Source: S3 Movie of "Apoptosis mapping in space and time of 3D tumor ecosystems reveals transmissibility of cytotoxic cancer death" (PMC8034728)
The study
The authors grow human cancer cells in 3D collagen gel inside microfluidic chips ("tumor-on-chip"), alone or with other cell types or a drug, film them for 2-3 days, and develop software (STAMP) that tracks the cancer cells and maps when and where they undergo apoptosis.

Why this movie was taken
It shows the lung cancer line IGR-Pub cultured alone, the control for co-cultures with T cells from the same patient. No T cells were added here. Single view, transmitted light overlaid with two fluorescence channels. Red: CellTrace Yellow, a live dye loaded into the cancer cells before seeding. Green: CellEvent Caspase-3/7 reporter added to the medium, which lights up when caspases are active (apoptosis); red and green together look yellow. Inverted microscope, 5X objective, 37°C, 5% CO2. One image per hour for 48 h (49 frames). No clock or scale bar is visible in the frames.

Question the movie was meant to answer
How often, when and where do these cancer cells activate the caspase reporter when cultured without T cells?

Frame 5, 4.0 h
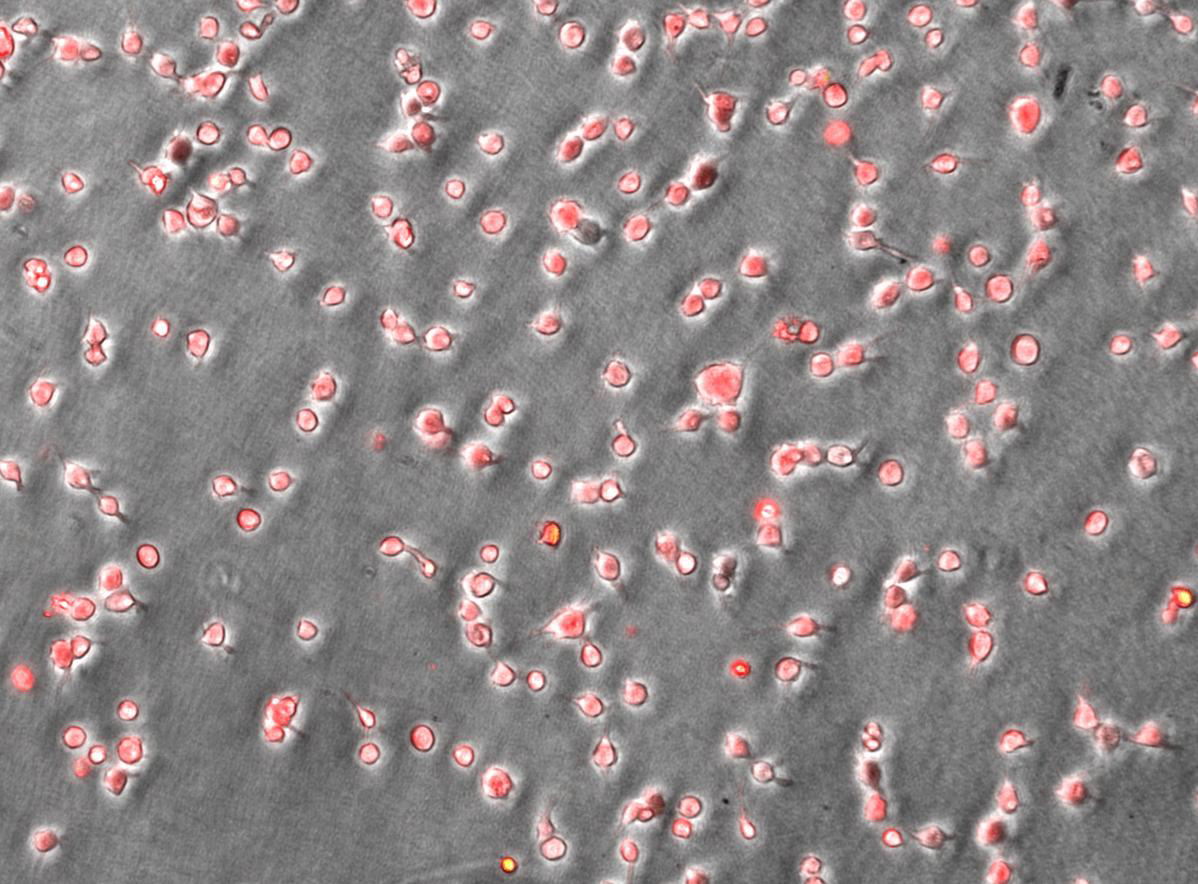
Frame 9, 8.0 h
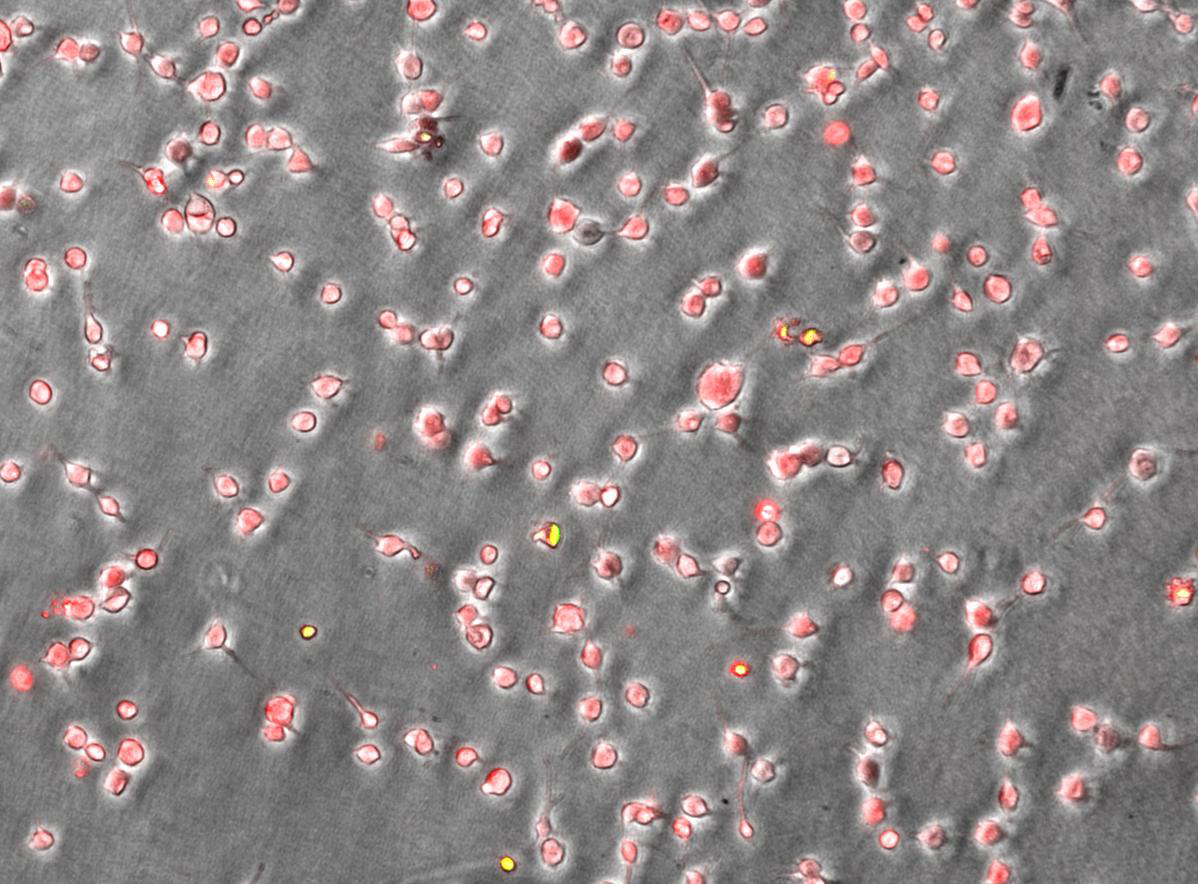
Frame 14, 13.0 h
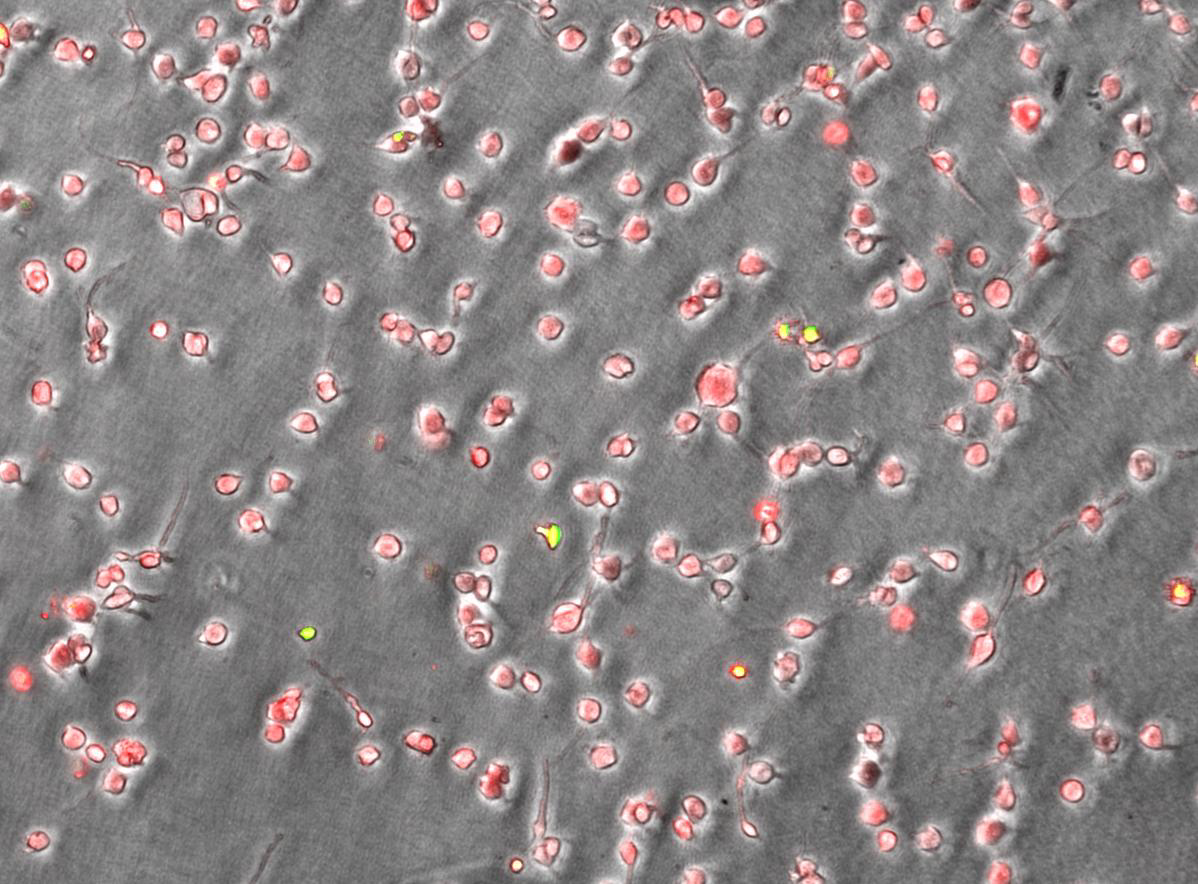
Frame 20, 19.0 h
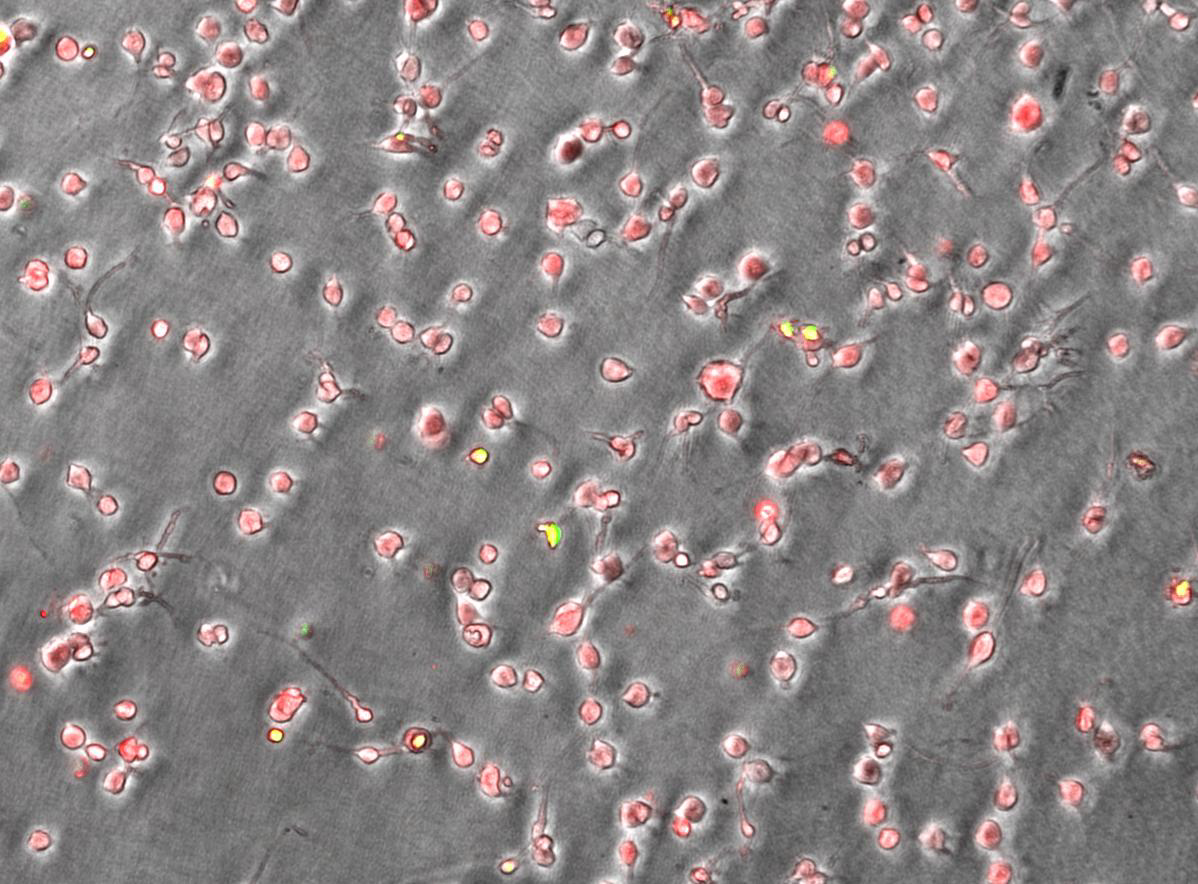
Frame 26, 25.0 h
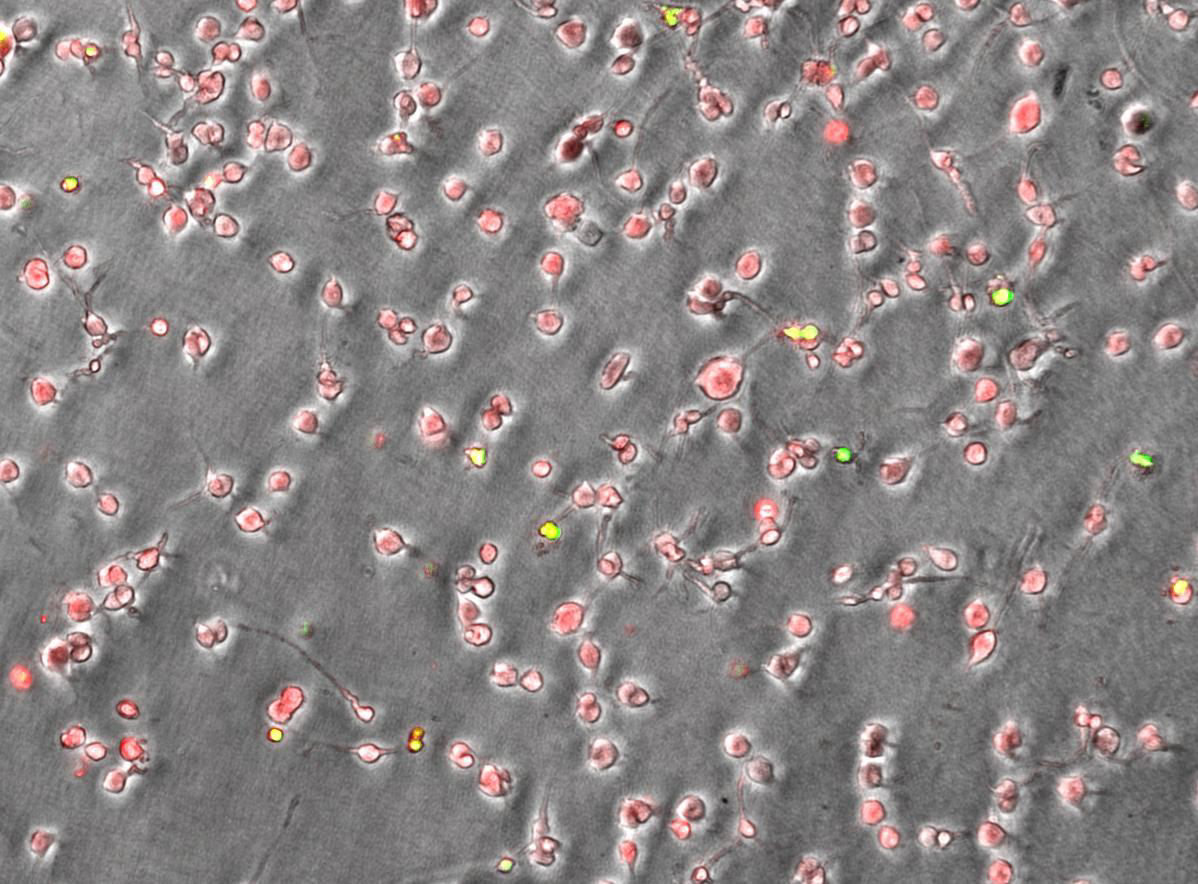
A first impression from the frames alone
A reporter-positive daughter is ringed by its living sister, and the sister dies about eight hours later. From about 16-17 h a reporter-bright core is surrounded by a reporter-negative rim. The rim cell collapses with concentrated CellTrace at 23 h and is positive by 24-25 h. In classical entosis the inner cell is usually the one that dies, often without caspase activity; here the inner cell is caspase-positive and the apparent host dies too. Possible explanations are sister inheritance, toxic corpse uptake, or a shared mitotic defect. The order of events is visible; true internalisation is not, because this is a single view at low magnification.

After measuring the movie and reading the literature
Dying cancer cell ringed by its doomed sister
In a film of lung cancer cells grown alone, one newly divided cell died and became ringed in the image by its sister, which died about seven hours later; but eight of nine living cells seen holding a dead cell in this film stayed alive while watched, so the film gives no evidence that the dead sister killed the living one.

Three tests that the claim needs cannot be run on these files: optical sections to prove enclosure, a membrane label, and matched contacts with sister, unrelated and no corpses. What follows is one event and a small count around it, all in S3.

The event is real. A mother at the lower left divides by 6 h, and the daughters stay in contact in every hourly frame. One daughter shrinks and concentrates its dye at 13-14 h, then becomes reporter-positive at 15-16 h. From 19 to 22 h it is a bright core inside a rounded, red, reporter-negative outline, with nested dark contours in most directions. At 23 h the outer cell collapses (585 to 423 px2) and is reporter-positive from 24 h. The first reader's order and timing hold.

Because dying signs precede the ring, apoptosis followed by wrapping or uptake fits better than entosis of a live cell. Simple overlap remains possible: after collapse the bodies lie side by side.

Does holding a corpse kill the holder? I followed nine holders. Eight were alive when last seen, after 8-39 h; only this one died. In five of nine the division is visible, so the holder is the probable sister: one died and four lived 18-20 h more. One holder (#9) lost its corpse signal and later appears to divide. The single death in 168 host-hours compares with 0.5-0.8 expected from background; the interval runs from about 0.03 to 10 times background. Holders were chosen by eye, so this is weak evidence both ways.

Two results cut against simpler readings. In two of six divided pairs with a death, both cells died (#17, #26); chance gives this about 6% of the time, which leans towards shared sister fate. And of 20 other deaths traced up to 17 h back, 18 show no clear division or holding sister, so sister holding is a minority pattern.

In the T-cell movie two dead cells were carried by living-looking cells for about 20 h; untreated breast cells gave no convincing case, and doxorubicin confounds its movie.

The paper does not describe the pair or corpse uptake in the passages read; Figs 3-6 show rates, survival and Pdeath, not pairs. It states that natural death does not spread, which fits. Nearest known work is mitotic entosis; peer uptake, holder survival and correlated sister death are also published.

Verdict: observation confirmed; the second death is most likely background or shared fate; corpse toxicity is unsupported but not excluded.

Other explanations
1. Overlap only (sister above or below the corpse). For: single view at 5X; side by side at frame 24; ring incomplete in some directions. Against: nested outlines for about four hours with a rounded outer cell; uptake looks clear elsewhere (S3 #15; S4 #25). About 0.3.
2. Entosis of a live sister. For: mitosis-linked entosis, with daughters engulfing each other and apoptotic inner deaths, is published. Against: here dying signs precede the ring. About 0.1.
3. Cause of the second death, shared sister fate or mitotic defect. For: both died in 2 of 6 pairs (#17, #26); sister death times correlate in HCT116 under cisplatin, not through proximity. Against: 4 probable sisters outlived a dead partner by 18-20 h. About 0.35.
4. Cause of the second death, background chance. For: 1 death in 168 host-hours is what background predicts. Against: the two-of-six count above. About 0.5.
5. Cause of the second death, corpse toxicity. For: order and delay; contact-induced death exists for neurons. Against: 8 of 9 holders survived. About 0.1; not excluded, since the interval reaches 10-fold.
6. Imaging artefact. Against: consistent over consecutive frames in phase and red; no duplicate frames. Under 0.03.

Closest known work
Nearest: PMC5505699 (passages read), mitotic entosis; daughters enter neighbours or each other and the inner cell dies by apoptotic or non-apoptotic means. Same: cell-in-cell after division, inner death. Differs: there the inner cell enters alive; here dying signs precede the ring.
PMC6796833 (passages read): NIH3T3 cells engulf dead peers. Same: homotypic corpse uptake. Differs: fibroblasts, induced death, no sister relation.
PMC6006149 (passages read): HCT116 cells engulf neighbours and the vast majority of cannibal cells stay viable. Same: holders mostly survive. Differs: drug or irradiation, not sisters.
PMC6299096 (passages read): sister death times correlate (rho about 0.64), not due to proximity. Differs: cisplatin, no engulfment.
PMC3312890 (passages read): 21 of 26 neurons touching free corpses died, most within 4 h; glia did not. Differs: neurons; here 1 of 9 holders died.
PMC5712531 (abstract only): efferocytosis by non-professional phagocytes.
PMC8034728 (source): natural death does not spread.
Left as new: only that IGR-Pub cells in 3D gel sometimes hold the corpse of their own probable sister (5 cases), with one such holder dying. I found no paper on a cancer cell dying after taking up its apoptotic sister (searches 18-20, 29-33).

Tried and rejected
Core-green dip while ringed read as restricted dye access: rejected, pixels clipped. Automatic ring detector: finds #17 but mostly flags ordinary dying cells in every movie and misses several holders (#27, #28, #33, #34, #44), so used only to pre-select views. Red-cell count (221-236 per sampled frame): used only for an approximate hazard. S2 nested pairs as replicates: rejected because of the drug and no visible division. My earlier statement that daughters dying soon after division are commonly held by their sister: withdrawn after the look-back at 20 other deaths, 18 of which show no clear division or holding sister. #36 is the same host-corpse pair as #27; #38 and #42 left out as ambiguous.

